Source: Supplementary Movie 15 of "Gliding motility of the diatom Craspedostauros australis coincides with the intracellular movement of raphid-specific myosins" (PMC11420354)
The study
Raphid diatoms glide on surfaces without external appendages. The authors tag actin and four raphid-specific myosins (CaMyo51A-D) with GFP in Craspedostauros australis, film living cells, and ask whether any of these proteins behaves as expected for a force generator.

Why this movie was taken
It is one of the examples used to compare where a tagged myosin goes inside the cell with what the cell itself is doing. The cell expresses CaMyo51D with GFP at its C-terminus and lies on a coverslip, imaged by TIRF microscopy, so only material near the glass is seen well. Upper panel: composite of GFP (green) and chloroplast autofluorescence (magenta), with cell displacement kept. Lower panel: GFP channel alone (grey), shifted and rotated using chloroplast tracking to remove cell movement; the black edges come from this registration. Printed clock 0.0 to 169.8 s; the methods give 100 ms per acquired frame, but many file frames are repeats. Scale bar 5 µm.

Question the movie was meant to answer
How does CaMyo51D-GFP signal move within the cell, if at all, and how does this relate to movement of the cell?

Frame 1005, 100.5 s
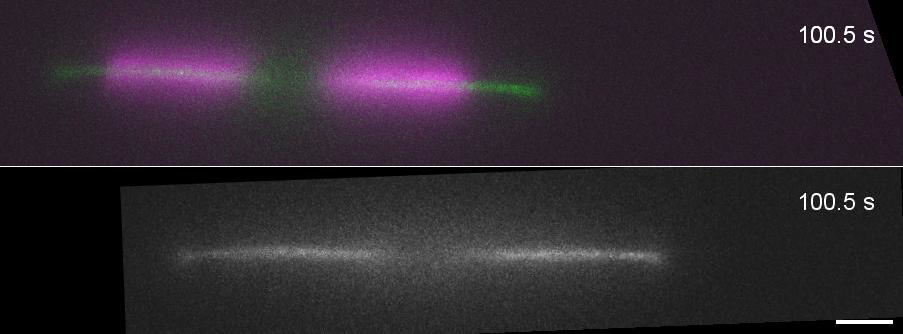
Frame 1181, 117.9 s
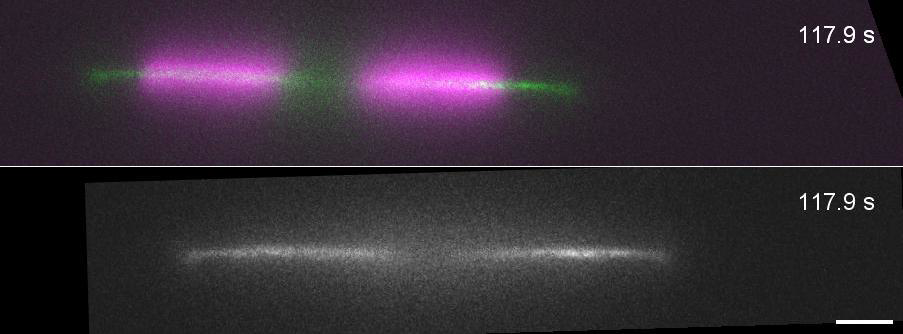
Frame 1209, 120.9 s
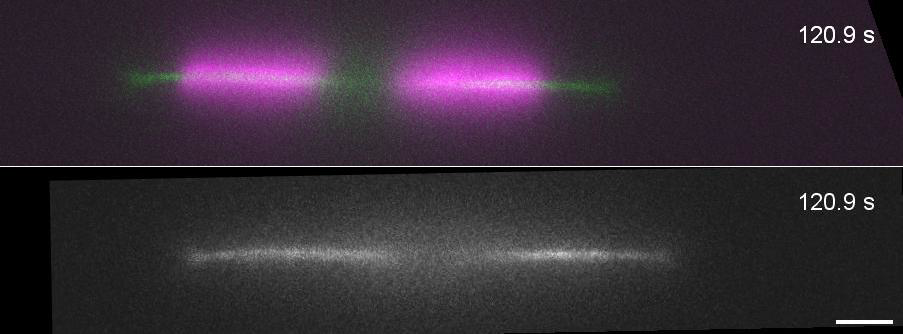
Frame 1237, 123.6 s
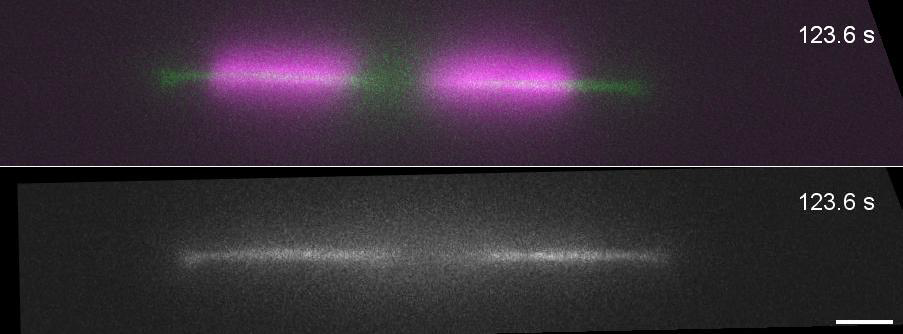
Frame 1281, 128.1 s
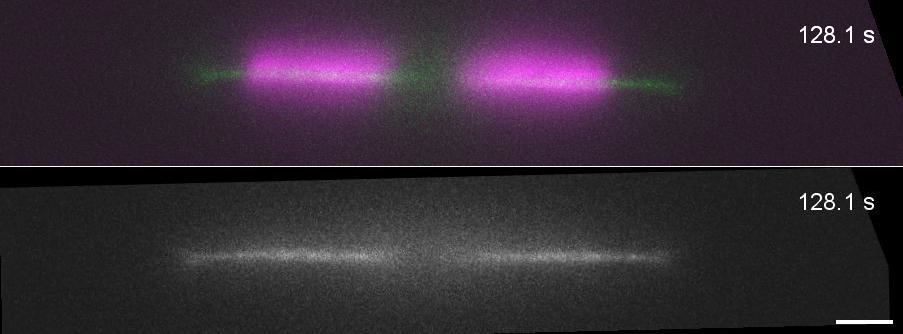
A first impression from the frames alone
The future leading end brightens while the cell stands still, before it reverses. The diatom barely moves between about 93 and 112 s. In that time autofluorescence of the chloroplast at the future leading end rises clearly above that of the other chloroplast; the two look similar at 82 to 87 s and unequal by 97 s. A stationary cell is not crossing an uneven illumination field, so the usual explanation is weak. In TIRF a brighter chloroplast could mean that this end has been pulled closer to the glass, so the cell may rock or reseat its adhesion some 15 to 20 s before launching that way. CaMyo51D-GFP in the same half does not brighten in parallel throughout, so simple proximity is not proven. A change in chlorophyll fluorescence yield in one chloroplast is the main alternative.

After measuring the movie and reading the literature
One chloroplast outshines its twin before a reversal
In one gliding diatom, filmed through one reversal, the chloroplast at the future front became about a fifth brighter than its twin, starting about 38 s before the cell set off, but this was not seen before two other filmed starts and its cause was not tested, so it is not evidence that cells tip before launching.

No test here could measure the height of the cell or the yield of its chlorophyll, only one reversal could be measured, and 0 of 2 other starts repeat the effect. The cause is therefore open. 

What is seen is an imbalance with different timing from the first account. The right/left autofluorescence ratio is near 1.00 at 15 s, 1.12 at 66-75 s, 1.29 at 92 s and peaks at 1.37 at 100 s, against noise of 0.007. It begins to rise at about 77 s, before and during a last slow leftward advance. Over 96-114 s, when the cell is nearly still apart from slight sideways drift, it starts and ends alike (1.345, 1.341). At 92-96 s the left chloroplast dims while the right is steady. The visible brightening at 100-112 s occurs in both chloroplasts and in GFP, so it is probably shared excitation, although the two channels' slow swings correlate only at 0.55. 

Does the cell tip? A rigid cell tilting, or lying in a smooth gradient, should change brightness progressively along each chloroplast. Instead the change is mainly a step: in 8 of 8 windows a step fits better than a line, and the within-chloroplast slope is 0.26 of that expected. Later in the movie the same measure reaches nearly one at 140-145 s, but 0.67 over 126-165 s, and that gradient may be illumination. The GFP halo shifts about 5% while chlorophyll shifts 21%. 

Several measurements point the other way. A small slope does grow to 0.023 and vanish by 115 s, with the GFP halo peaking at the same time, so a minor tilt or illumination part exists. The GFP raphe line also rises in the right half until about 86 s; it then falls while chlorophyll stays high, but myosin relocation confounds it. 

A fixed uneven field fails, because the same position gives different ratios on the two passes. Drifting interference remains possible and untested; the Methods acknowledge interference and z-jumps. 

In S10 the ratio is constant before departure; in S7 the future trailing chloroplast gains; in S9 an imbalance develops in a cell that never reverses; S12 could not be tested. 

The best reading, inferred and no better than even, is a chloroplast-wide change in yield or plastid position that coincided with the reversal. Single leaf chloroplasts differ in fluorescence transients over tens of seconds. Contact-site switching accompanying reversals is established in this species, but not demonstrated here. The paper does not report the imbalance; Fig 6c shows only 60 s. Interest is low.

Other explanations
1. Uneven, interfering or drifting 488 nm illumination: about 27%. For: slow intensity swings appear in both channels and the Methods report interference patterns; ratio varies with position after 118 s and in S14. Against a fixed field: same positions, different ratios on the two passes (x=306: 1.162 vs 1.266; x=350: 1.007 vs 1.158), and the ratio rises while the cell moves only 0.17 um (63.5-80 s, 1.10 to 1.15). Drifting fringes were not tested; they should affect the GFP halo too, which moves only 5%. The two channels' swings correlate only moderately (slow 0.55, flicker 0.24), so 'shared excitation' is itself only partly supported. 
2. Rigid tilt or reseating of the future front toward the glass: about 14% as main cause. For: raphe-line co-rise and the small within-chloroplast slope above. Against: line R/L falls to 1.13 at 108 s while chlorophyll stays high; within 90-115 s line and chlorophyll ratios correlate at -0.54, halo and chlorophyll at +0.24; stepped profile; no clear width or peak-to-wing change (insensitive). The line also carries CaMyo51D redistribution, so it is not a clean height gauge. 
3. Switch of raphe contact site: about 8%, overlaps with 2; known in this species, height not measured here. 
4. Display scaling, saturation or bleaching: about 6%. Ratio independent of global scaling, background flat, saturation late; differential bleaching would not reverse.

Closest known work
Nearest: PMC13056149 (opened, passages): C. australis by interference reflection; cells switch between one- and two-raphe contact, and one-to-two switches are often accompanied by reversals. Same species and the mechanism the first reader had in mind, measured directly; no chloroplast intensity in the passages read. 
PMC5442853 (opened, passages): single leaf chloroplasts in continuous light have significantly different fluorescence transients (P-T decay 34.6 s, SD 10.6 s). Same kind and time scale of divergence; leaf, not diatom. 
PMC11420354 (source, opened): same movie; chloroplast signal is a tracking aid. 
PMC11663583 (opened, passages): diatom chloroplast calcium signals in high light act independently of the cytosol; not a comparison of two plastids. 
PMC10864569, PMC11962607, PMC12783169: search openings only. 
Left as new: one uncontrolled instance of two chloroplasts of one diatom diverging by about 20% within 25 s.

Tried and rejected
Fixed illumination field (different ratios at same positions). Saturation or contrast step. Pure common-mode excitation (the ratio survives). Defocus from transverse width and peak/wing ratio (no clear change, but insensitive). First segmentation of S10 failed because chloroplasts merge; replaced by half-cell split. S12 after about 12 s unusable. Not run: drifting-fringe test, step-versus-slope test in other movies, and any height measurement.

